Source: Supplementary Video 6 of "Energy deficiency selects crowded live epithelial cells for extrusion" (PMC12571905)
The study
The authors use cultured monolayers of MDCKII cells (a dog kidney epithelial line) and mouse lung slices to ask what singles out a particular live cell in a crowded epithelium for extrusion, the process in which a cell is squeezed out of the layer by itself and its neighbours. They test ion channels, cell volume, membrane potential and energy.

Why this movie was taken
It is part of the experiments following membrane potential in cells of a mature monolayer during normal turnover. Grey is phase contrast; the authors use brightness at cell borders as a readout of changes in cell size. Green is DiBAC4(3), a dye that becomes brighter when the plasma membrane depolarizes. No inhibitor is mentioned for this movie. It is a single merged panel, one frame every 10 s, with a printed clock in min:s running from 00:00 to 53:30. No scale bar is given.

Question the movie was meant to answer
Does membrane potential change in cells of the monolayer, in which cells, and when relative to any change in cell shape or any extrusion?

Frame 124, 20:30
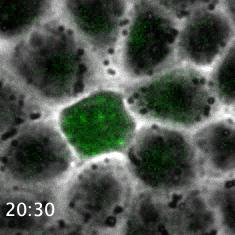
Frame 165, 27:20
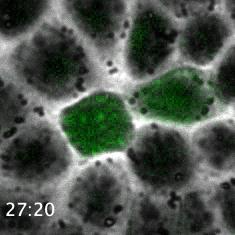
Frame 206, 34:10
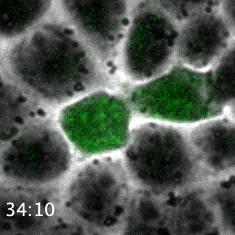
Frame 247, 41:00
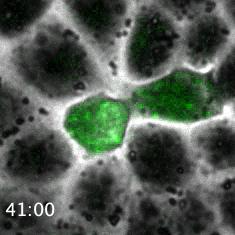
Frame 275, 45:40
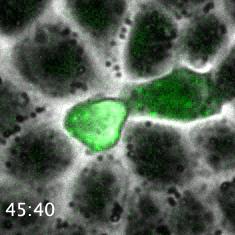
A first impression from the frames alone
The first cell leaves its shape plateau just as its neighbour depolarizes: a neighbour's collapse may trigger narrowing. Seen: the central cell holds voltage loss and a nearly constant outline for about 20 min. Its right corner then pulls in mostly between about 27:00 and 30:30 and largely pauses until about 36:40. This is the same window in which the second cell's DiBAC4(3) rises steeply (25:00-29:00) and its lower border brightens. The retreat starts on the side facing that cell. Inference: depolarization may only prime a cell, and the next step could be set off mechanically when an adjacent cell loses volume or changes tension at the shared vertex. Two cells that depolarize in sequence would then cooperate. A fixed internal delay or chance would give the same timing in one pair. The bright wedge forming at this corner could also make the edge look displaced.

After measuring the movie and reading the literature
Neighbour's voltage loss coincides with cell narrowing
In one pair of kidney cells, a depolarized cell began to narrow within about two minutes of its neighbour depolarizing, but two lone cells in other movies narrowed with no neighbour visibly shrinking, so a shrinking neighbour is not required.

The tests that would settle this, comparing many depolarized cells with and without a depolarizing neighbour, marking the membrane, or depolarizing one neighbour on purpose, cannot be run on these files. What follows rests on one pair in one movie, plus lone cells elsewhere filmed without voltage dye.

The coincidence is seen. The first cell's outline area holds within about 2% from 12 to 25 min and breaks at about 26 min. The second cell's dye starts its steep rise at 25.1 min and its lower border brightens from 26.3 min. Spliced frames and drift do not explain it.

The details that suggested a local pull hold up less well. The face towards the second cell moves outward, bottom and left sides lose area, and the far half breaks by itself at 27.3 min (26.0-28.5). By half-level or steepest gradient the corner starts inward near 22 min, before the neighbour's dye onset; a fixed threshold puts it at 25.6, and the dye edge barely moves. Reading the edge beside a nearly saturated wedge is unreliable.

A shrinking neighbour is not required: 2 of 2 lone cells, in Videos 2 and 5, narrowed without one. In Video 5, under hypertonic medium, two touching cells took about 16 and 22 min from darkening to brightening, against about 16-18 for the lone cell. The main cell's early dip at 4-7 min and rounding at about 40 min give roughly 35 min, inside the spread of Fig. 1b. I therefore favour the cell's own course, at about 65%.

Several results cut the other way. The order in this pair is the order a trigger predicts. Bright surround never relaxes after the early dip, so calling that dip the paper's early shrinkage is uncertain. Video 2's clock and caption disagree, so its 36 min could be 72. Shrinking cells in Video 5 are clustered, and the two touching ones whiten within about 4 min, which fits shared crowding but also some neighbour influence. The first cell's own dye also climbs as it narrows. An effect on timing, or the reverse direction, remains open.

The paper shows the second green cell in Fig. 3a without discussing it in the passages read; a referee noted that neighbour voltage differentials were untested. The nearest other paper opened, an extrusion cascade in mutant fly embryos, is only distantly related. What is left as new is a 1-2 min coincidence in one pair.

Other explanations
1. Neighbour's collapse triggers or speeds narrowing (the reader's idea), about 10%. For: order and shared vertex in 1 of 1 pair; clustering in Video 5. Against: corner retreat may begin about 3 min before the neighbour's dye onset; the far side joins in; 2 of 2 lone cells narrow anyway. An effect on timing alone is not excluded.
2. Reverse direction, the first cell's shape change loads the neighbour and opens its channels, about 10%. For: half-level and gradient breaks at 21.7 min precede the 25.1 min dye onset; the paper calls ENaC a tension sensor. Against: total area breaks after that onset. DiBAC lagging voltage (established knowledge) would put the true voltage change earlier still.
3. Optical displacement by the bright wedge as sole cause, about 10%; likely part of the corner step. For: wedge maximum rises 232 to 251, near saturation; criteria disagree; dye edge hardly moves. Against: the far half, away from the wedge, narrows from 27.3 min.
4. The first cell's own second change, about 5%: its dye rises from 44.7 at 24 min to 54.3 at 30 and 75.8 at 40. This could be further depolarization or simply a thicker cell, and cannot be separated here.
5. Common local cause (crowding, low ATP): included in the best explanation. Clusters appear in Fig. 3a with 4-AP and in Video 5.

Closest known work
Nearest opened: PMC12571905 (source). Same movie, cells and sequence, with a variable delay after shrinkage. It does not examine one depolarized cell's effect on another. Left as new: only the 1-2 min coincidence in one pair.
PMC10108703 (opened, passages): in EGFR-mutant Drosophila embryos sporadic extrusion starts a cascade of extrusions. Same: one extrusion promotes others. Differs: apoptosis-dependent, mutant embryo, no voltage, and recruits new cells rather than releasing a depolarized one.
PMC11558136 (search opening only): collective extrusion from differing mechanical behaviours; no voltage in the opening.
PMC4914932 (search opening only): MDCK extrusion depends on neighbour status with active YAP; no voltage timing in the opening.
No match for the neighbour-trigger idea in 8 searches of openly licensed papers.

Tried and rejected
- Dye edge as an independent outline: weak before about 14 min and noisy; its corner break is unconstrained.
- Phase outline after about 38 min: fails as the cell interior brightens.
- Dark area of the second cell: segmentation leaks after 27 min, so its own shrinkage was not measured; only its border brightening was.
- Lower-right neighbour's brief dye flares (13-22 min) as a negative control: small and partly shared with global fluctuations.
- Videos 1, 3 and 4: sampled frames only, no usable pairwise timing.
- Video 5 delays are approximate readings of brightness curves on the printed clock.
- Extra movies and pairs could not be added: the five-movie limit was reached and none has the dye.

